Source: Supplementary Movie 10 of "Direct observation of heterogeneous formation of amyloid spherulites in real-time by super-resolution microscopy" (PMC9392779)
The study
The authors let purified human insulin aggregate in warm acidic salt solution (0.5 M NaCl, 20% acetic acid, pH 1.7) on poly-L-lysine glass, without cells. About 1 in 10,000 insulins carries Alexa Fluor 647. In their method, REPLOM, each labelled insulin that binds is seen by TIRF as a spot, located precisely, then bleached.

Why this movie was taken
It is one of several showing the analysis of single aggregates. It is a computed animation, not raw fluorescence. Layout, inferred from the methods as panels have no titles: top left, located spots (black dots) over a yellow-to-red map, probably estimated spot density; top middle, lines of a minimum spanning tree joining neighbouring spots; top right, region counted as aggregate (yellow) on purple; bottom, its area ("Size in pixels") against frame number. Image axes have no printed unit, probably nm. The plot runs to nearly frame 400; frames in such experiments were generally 20–40 s apart. This movie's exact interval and temperature (32, 37 or 45 °C) are not given.

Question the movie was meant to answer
How do the shape and area of a single insulin aggregate change over time?

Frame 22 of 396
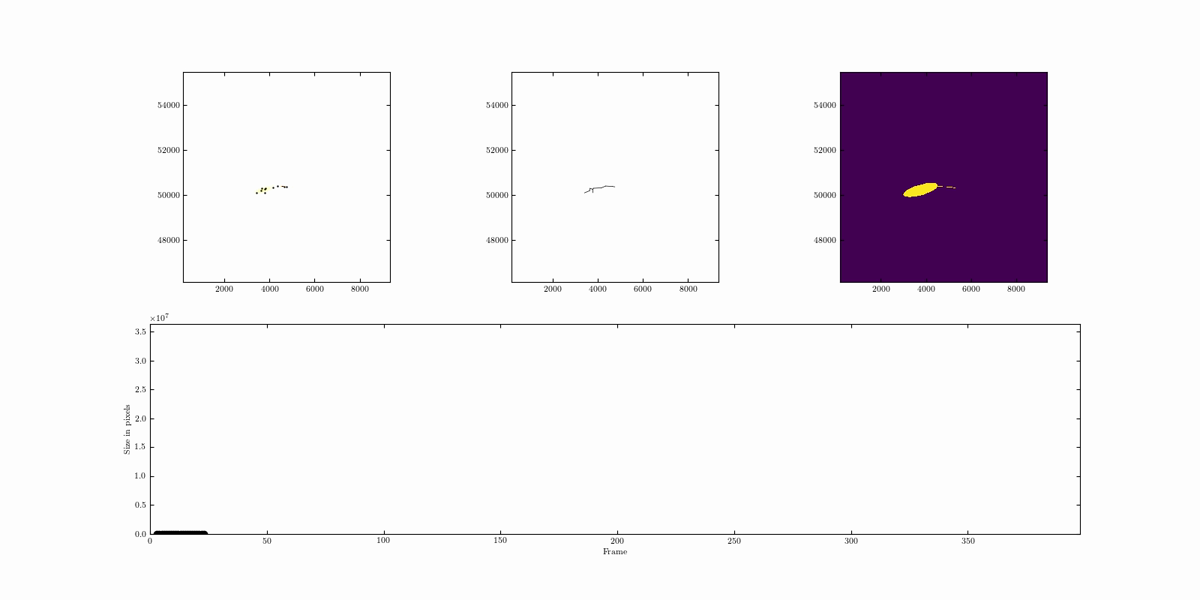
Insulin is a small hormone of two disulfide-linked chains, stored in the body as zinc hexamers and active as a folded monomer. Here acetic acid favours monomers, while heat and low pH loosen the fold. Salt speeds the process, probably by altering the fold as well as by screening the positive charges that keep molecules apart (PMC3221682). In other work, insulin treated this way restacks into β-sheet-rich amyloid fibrils, which can also build spherulites, with fibrils radiating from a core. The experiment asks how one such aggregate extends from its seed, evenly in all directions or along preferred ones, and how fast its area rises.

The aggregate is very small when the analysis first draws it. Roughly a dozen labelled insulins lie in a line about 1.3 µm long, and the tree joins them as one chain with a short side spur. With 1 in 10,000 labelled, each spot probably stands for thousands of unseen molecules. The whole line appears at once in this frame, after frames with empty panels, so the flat zero before it does not measure a lag; a group is probably counted only once it holds enough molecules. Similar samples are warmed for hours beforehand to skip the lag (PMC12079458). The opening frames label the area in nm², and the counted oval covers about 0.6 µm². Its elongated outline hints at directional growth, but so few spots cannot separate a young fibril from an asymmetric spherulite seed, and the smooth oval owes much to the fitting.

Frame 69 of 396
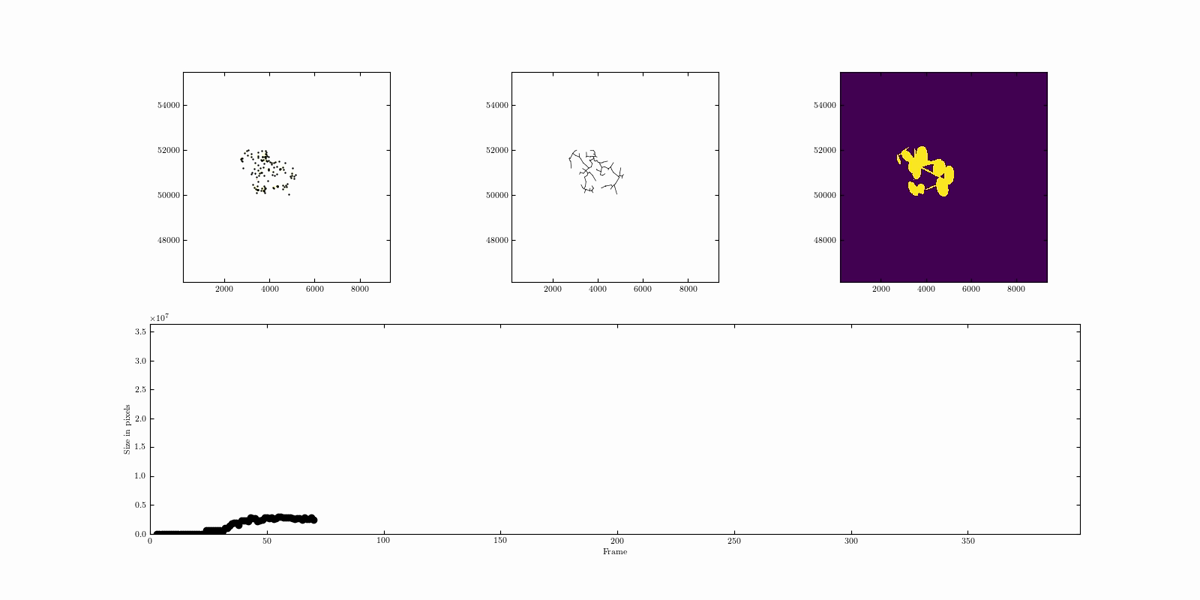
The aggregate has spread from a line into a branched patch about 2 µm across, then nearly stopped widening while insulin kept binding slowly inside it. Its area stays near 0.6 µm² until about frame 29, climbs to about 2.5 µm² by the low 40s, then levels off between about 2 and 3 µm². Meanwhile the labelled insulins rise from about a dozen to around 90–100, at only about one per frame during the plateau.

The new material lies almost wholly to one side of the original line, so growth is uneven, and the earlier hint of a single fibril weakens. The step outward is sudden: a whole group over 1 µm from the line enters the analysis at frame 29, and another at frame 32, each later bridged to the rest. So many labelled molecules are unlikely to have landed together; sparse binding there was probably left uncounted until it passed a threshold, so the climb looks steeper than the growth behind it. Unlabelled fibrils may already have linked the groups, or separate nuclei may have merged. The plateau probably reflects slow infilling, though TIRF would miss growth away from the glass. The shifting lobes and gaps are largely refitting.

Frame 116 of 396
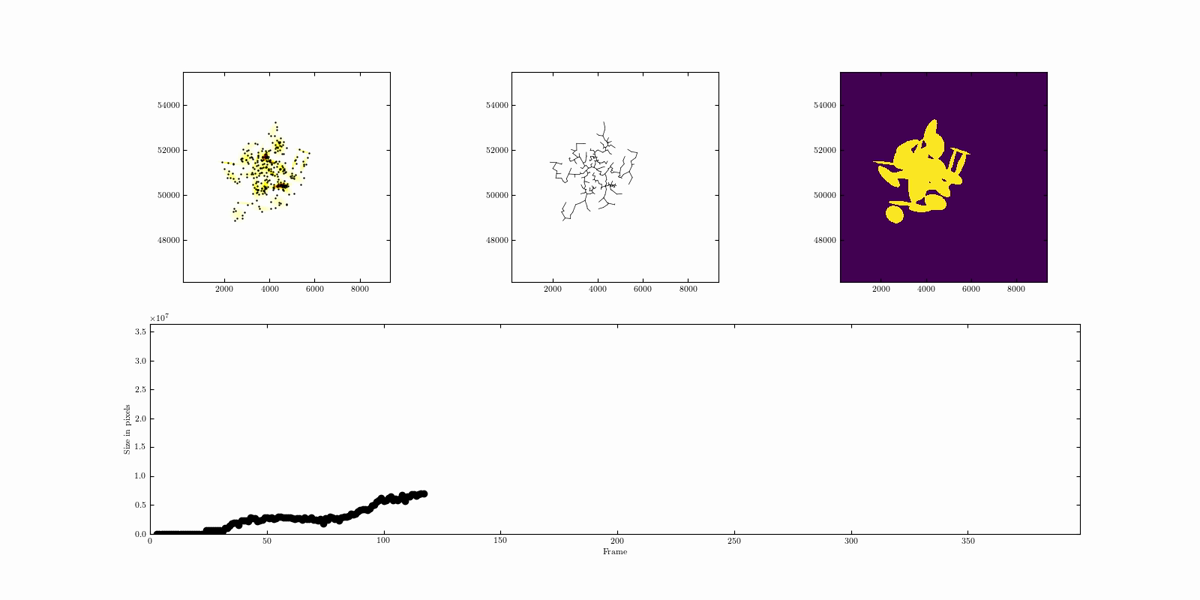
The aggregate has resumed spreading after its plateau, and now extends on all sides. Its area holds near 0.25–0.3 × 10⁷ until about frame 80, roughly doubles to 0.6 × 10⁷ by frame 100, then creeps to about 0.7 × 10⁷. The first new insulins bind just beyond the old edge on several sides, then more fill in behind them; by now the aggregate is about 4 µm across, with its densest binding still in the interior.

This looks more like a spherulite than a lone fibril: fibrils probably lengthen outward at their tips while branches, or new fibrils nucleated on old ones, thicken the middle. The one-sided growth noted earlier therefore looks like a passing phase. Branches built during the plateau may have supplied more growing ends, but a rim that was already there could also have become visible as rare labels accumulated. The newest extensions, including an apparently separate patch, rest on few molecules, so their outlines are uncertain.

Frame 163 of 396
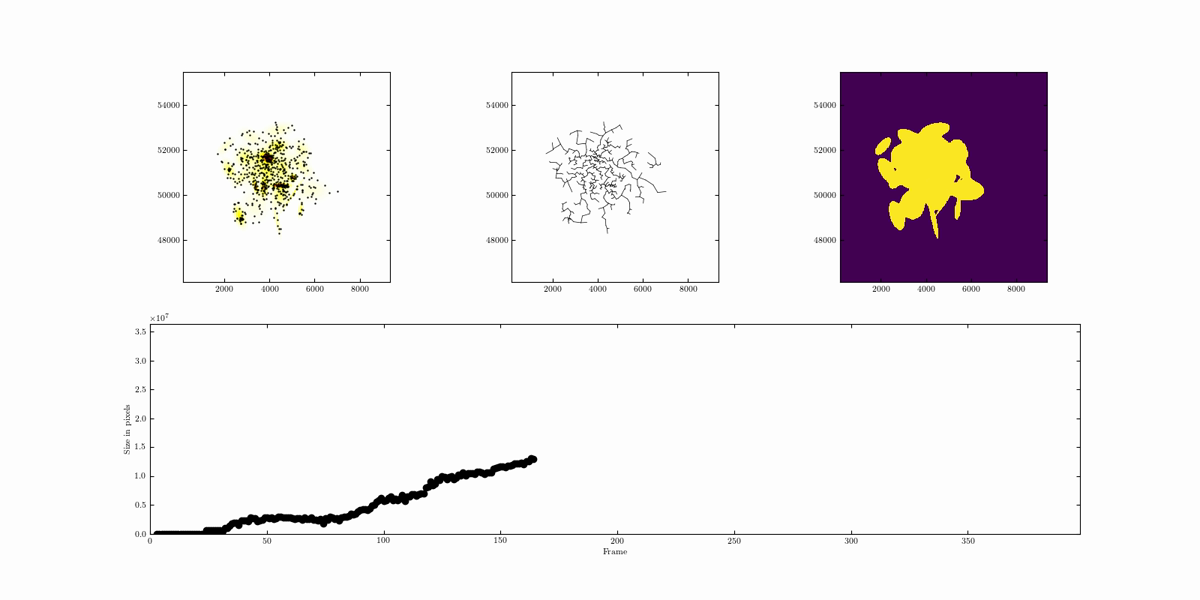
The aggregate is spreading and consolidating together: insulin extends it on several sides while filling the spaces between its arms. The area nearly doubles, from about 0.7 to 1.3 × 10⁷ nm² (7 to 13 µm²), rising quickly to about 1.0 by the mid-120s, slowly until the mid-140s, then faster again. Labelled insulins also nearly double, from about 220 to 420. The outermost of them move out by roughly 0.7–1.1 µm on four sides, one carrying a thin spur, but hardly move on the others. The separate arms merge into a nearly solid body roughly 4–5 µm across, as expected if fibrils lengthen, branch and nucleate new ones along their sides, although accumulating rare labels would also close gaps.

Two dense foci persist in the interior, perhaps marking where growing ends are most crowded. The outlying patch that looked uncertain has kept gaining molecules and is now a compact cluster, so it is probably real: either a branch or a neighbouring nucleus being absorbed. Its join to the main body, like the spur, is still thinly sampled. Overall, the roughly radial build favours a somewhat lopsided spherulite.

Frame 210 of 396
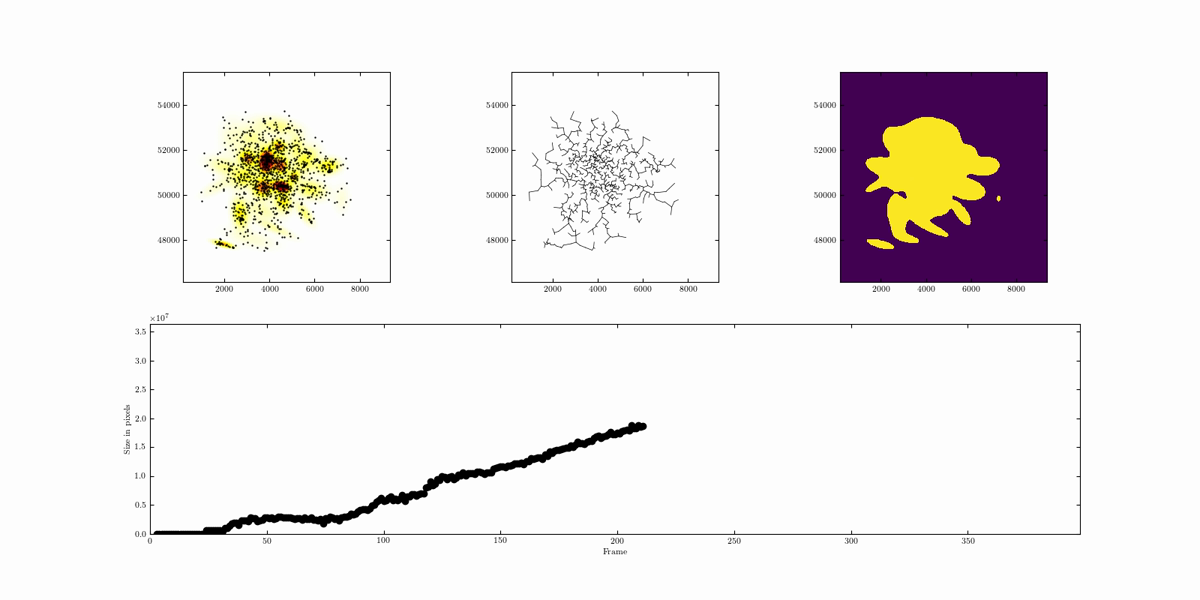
The aggregate is spreading outward again while insulin keeps binding in its core. Its area climbs almost steadily from about 1.3 to nearly 1.9 × 10⁷, without the earlier stalls, as expected if many growing ends now share the work and no single branch sets the pace. It reaches roughly 6 µm across, extending on both flanks and on the side bearing the spur, but hardly on the side opposite the spur, so the spherulite stays lopsided.

New insulin collects just beyond one flank as an island, which joins the main body by about frame 179 and then keeps gaining molecules. A farther patch appears around then and gathers into a short line; the tree soon reaches it, but the counted region remains separate. These are probably sparsely labelled branches, though nearby nuclei remain possible.

The two interior foci grow denser, so the core still offers binding sites, probably on fibril sides or new branches. The changing finger shapes are mostly refitting.

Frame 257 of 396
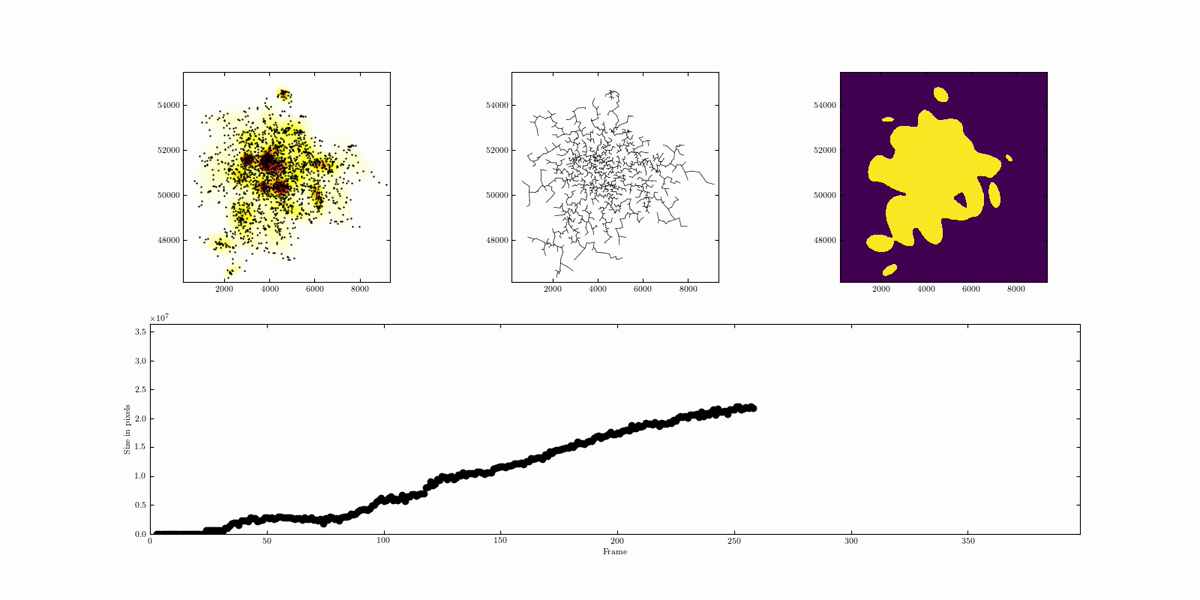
The aggregate is binding insulin faster than before, yet its counted area grows more slowly. About 410 labelled insulins join, against about 330 in the previous interval, while the area gains only about half as much as it did then, from about 1.9 to 2.2 × 10⁷ nm². Free monomer is therefore unlikely to be running short. The outermost insulins also keep advancing on several sides, so the slowing mainly means that the new rim is too sparsely sampled to be counted. That would fit fibrils, or branches from them, reaching out before the spaces between them fill.

Insulin also keeps adding within the existing footprint. A third dense focus stands out beside the one lying away from the original line, and another dense cluster builds near one flank, so heavy binding is no longer confined to two places. Beyond the edge, a compact cluster appears by frame 233 on the side away from the line-shaped patch and persists. That patch thickens and touches the main body, while another small group enters the count farther out at frame 239. These may be sparsely labelled branch tips or separate nuclei; tree links cannot prove physical connection.

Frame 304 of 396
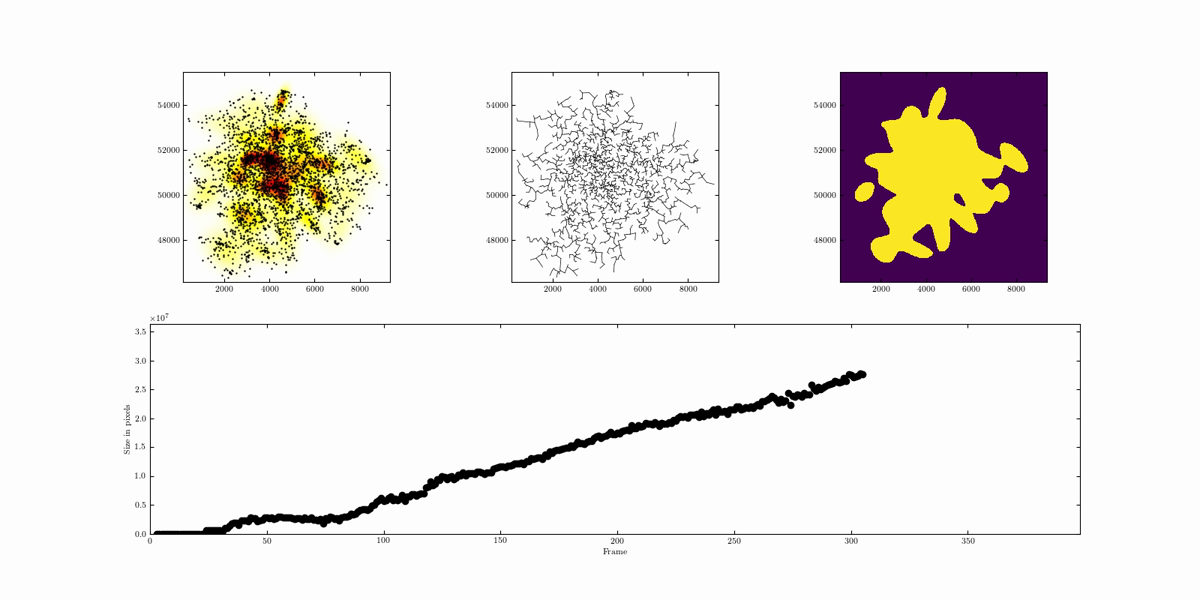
The aggregate's counted area is rising faster again as insulin fills in its sparse rim. The area climbs from about 2.2 to 2.8 × 10⁷ nm², close to the gain between frames 163 and 210, and more than half of the gain lies over 3 µm from the centre. About 580 labelled insulins join, against about 410 in the previous interval, so binding has kept accelerating through the slower stretch. The outermost insulins now advance less than before on most sides, so the counted edge is partly catching up with molecules already bound beyond it. The jumps near frame 273 are mostly refitting, as thinly sampled patches enter and leave the count.

Insulin is filling the gaps to outlying clusters. The compact cluster beyond the edge lengthens toward the body and first joins it as a narrow arm at about frame 288, and the line-shaped patch has also been absorbed. That favours sparsely labelled branches, although a neighbouring nucleus overgrown by the spherulite would look similar. New insulin also collects farther out on both flanks, making the outline more even all round.

The core foci are merging: bound insulin fills the space around them and joins the third focus to its neighbour. The core is now so crowded that spots overlap, so its binding rate can no longer be judged well.

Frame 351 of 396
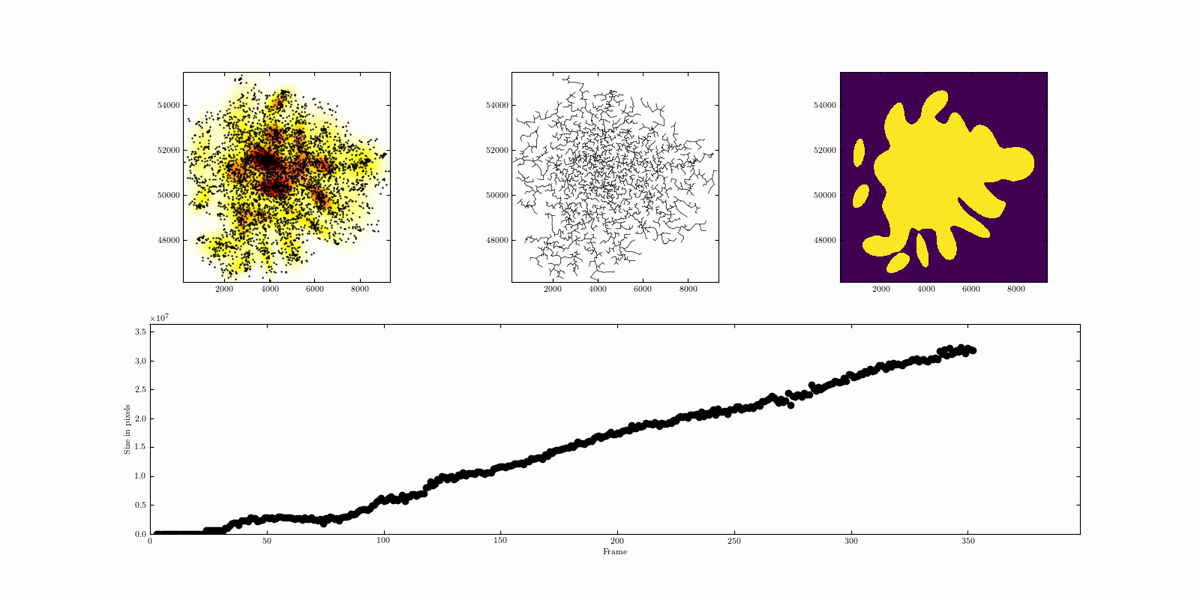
The aggregate keeps taking up insulin at an undiminished rate, although its area growth is slowing again. About 12 labelled insulins join per frame, as in the previous interval, so neither free monomer nor binding sites seem to be running out; more of the insulin is adding density without adding counted area. The area rises from about 2.8 to 2.95 × 10⁷ nm² by the mid-310s, creeps to 3.0 by the mid-330s, then steps to about 3.2 and levels off. The step comes as a narrow fitted spike on one flank gives way to a broad lobe, so it is at least partly refitting.

Insulin does accumulate there: a patch on that flank, separate from the absorbed line-shaped patch, gains molecules until the lobe joins the body, which suggests a sparsely labelled branch. On the opposite flank, two patches remain separate, one of them new. A few molecules also enter the analysis beyond the edge on the side away from the spur. Elsewhere the outermost insulins mostly stay where they were, so the aggregate is now filling its footprint more than widening it.

The core stays crowded with bound insulin, but its shading shifts with the fit and its spots overlap, so continued binding there cannot be measured.

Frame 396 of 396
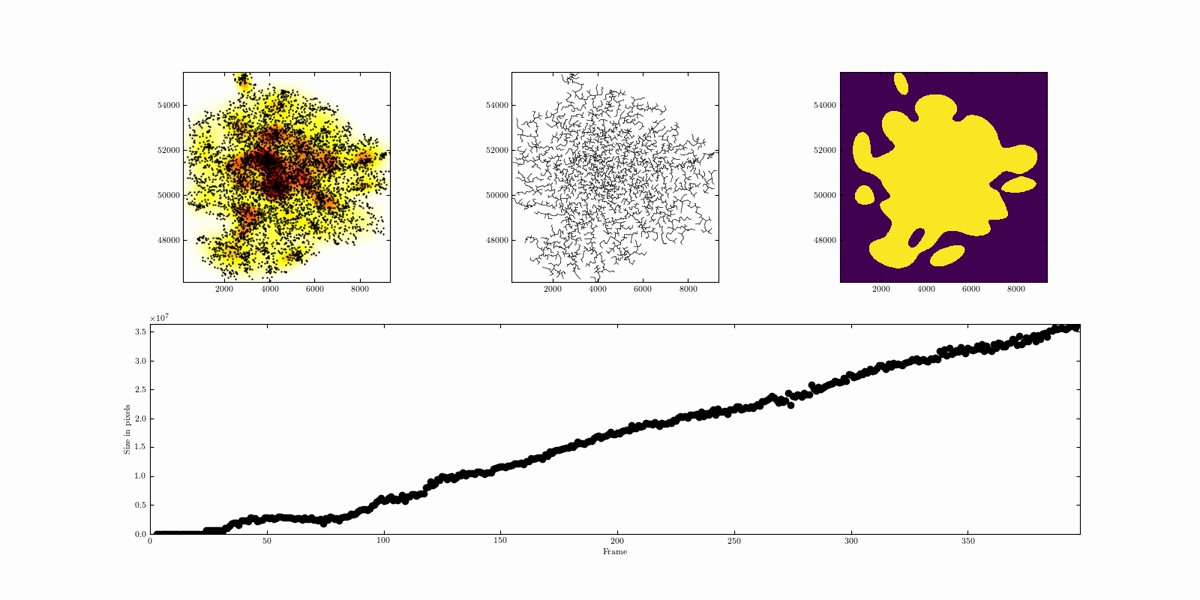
The aggregate is still growing when the movie ends, now mainly by filling a footprint that has almost stopped widening. Its area rises from about 3.2 to 3.6 × 10⁷ nm² (36 µm²), mostly after frame 359, before flattening briefly at the end. Labelled insulins join at about 11–13 per frame, about as before, yet the outermost ones scarcely move. Part of that limit lies against the border of the analysed window, but the diagonal directions, which have room, also hardly advance. Insulin fills the spaces between arms, notably on the side opposite the spur, and one of the two separate patches joins the body by frame 378. The few molecules beyond that same side gather into a compact cluster, counted from frame 366 onward. It may be a sparsely labelled branch or a separate nucleus; the shifting holes and lobes are largely refitting.

Overall, a short line became a lobed, roughly radial body, as expected of a spherulite. Since about frame 80 its area has risen roughly linearly, so the average counted edge has slowed as it enlarged. Insulin binding did not slow with it, which argues against monomer shortage. More probably, growing ends became crowded at the rim, or fibrils grew away from the glass, while branching and infilling continued behind.

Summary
Acid, heat and salt push insulin to unfold partly and restack into amyloid. In other work, its fibrils can build spherulites, and each new fibril offers ends for elongation and sides where branches may start. Here a short line of about a dozen labelled insulins, first drawn at frame 22, became a lopsided patch of 2–3 µm² by the mid-40s. Its area then stalled until about frame 80 while insulin bound slowly inside.

Spreading resumed on several sides. By frame 116 the aggregate was a branched body about 4 µm across, and by frame 163 its arms had largely merged. Its area reached about 19 µm² at frame 210, 28 at 304 and 36 at 396. Binding sped up from about one labelled insulin per frame in the stall to about 12 per frame after frame 257, and then held. After about frame 304 the outermost insulins hardly advanced, so late growth was mostly infilling. Fibril elongation plus branching or secondary nucleation would explain this, but single fibrils are not resolved. At 20–40 s per frame, the movie spans roughly 2–4 hours.

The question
The movie answers partly. The shape changes from a line (frame 22) to a branched patch (116), then to a lobed, roughly radial body (210–396). That suggests a spherulite, unlike the elongated aggregates in Movies 7 and 9. The area shows a rise, a plateau, then roughly linear growth from frame 80 without lasting saturation; the zeros before frame 22 do not measure a lag, because no region was yet drawn. The linear rate, about 0.1 µm² per frame, is roughly 2,500–5,000 nm²/s. In a later study at 45 °C, branching anisotropic spherulites averaged about 8,000 and isotropic ones about 29,000 (PMC12079458), so this one was slow, or cooler. For a compact body, linear area gain means the average edge slows: the equivalent radius grew about half as fast after frame 210 as between 116 and 210. Because binding did not slow, monomer shortage is an unlikely cause. Rare labels, groups that enter the count all at once, refitted outlines and TIRF's shallow view leave the early shape, exact edge and full volume uncertain, and late spots reach the window's border. One aggregate cannot give a general law.

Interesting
The core first has two dense foci just over 1 µm apart (frames 116 and 210), only one overlapping the original line; a third stands out by frame 239, and all then merge. The second lies near a group that entered the count separately at frame 29. It could be a separate nucleus or a site of heavy branching; other work links uneven insulin growth to multiple nucleation sites (PMC10897458). I am confident that the foci are real, but not of their origin. Labelling early and late insulin with different dyes, with 3D imaging, could show which came first and how they connect.

Area stalled between the mid-40s and frame 80 while binding fell to about one labelled insulin per frame, then rose to nearly four. Movie 8 shows a similar early plateau. Fibril ends may pause, as single prion-protein fibrils do (PMC10100569), or growth may have gone upward. The stall is clear, its cause a guess. Comparing many aggregates in one field would test for shared causes such as temperature drift; 3D imaging would test upward growth.

Outlying groups enter the count ahead of the body, often complete in one frame (29, 174, 239), and several later join it. A counting threshold probably makes them look more sudden and separate than they were. Sparsely labelled branches seem likelier than independent nuclei, with moderate confidence. Denser labelling, or electron microscopy of the same aggregate, would reveal any connecting fibrils.

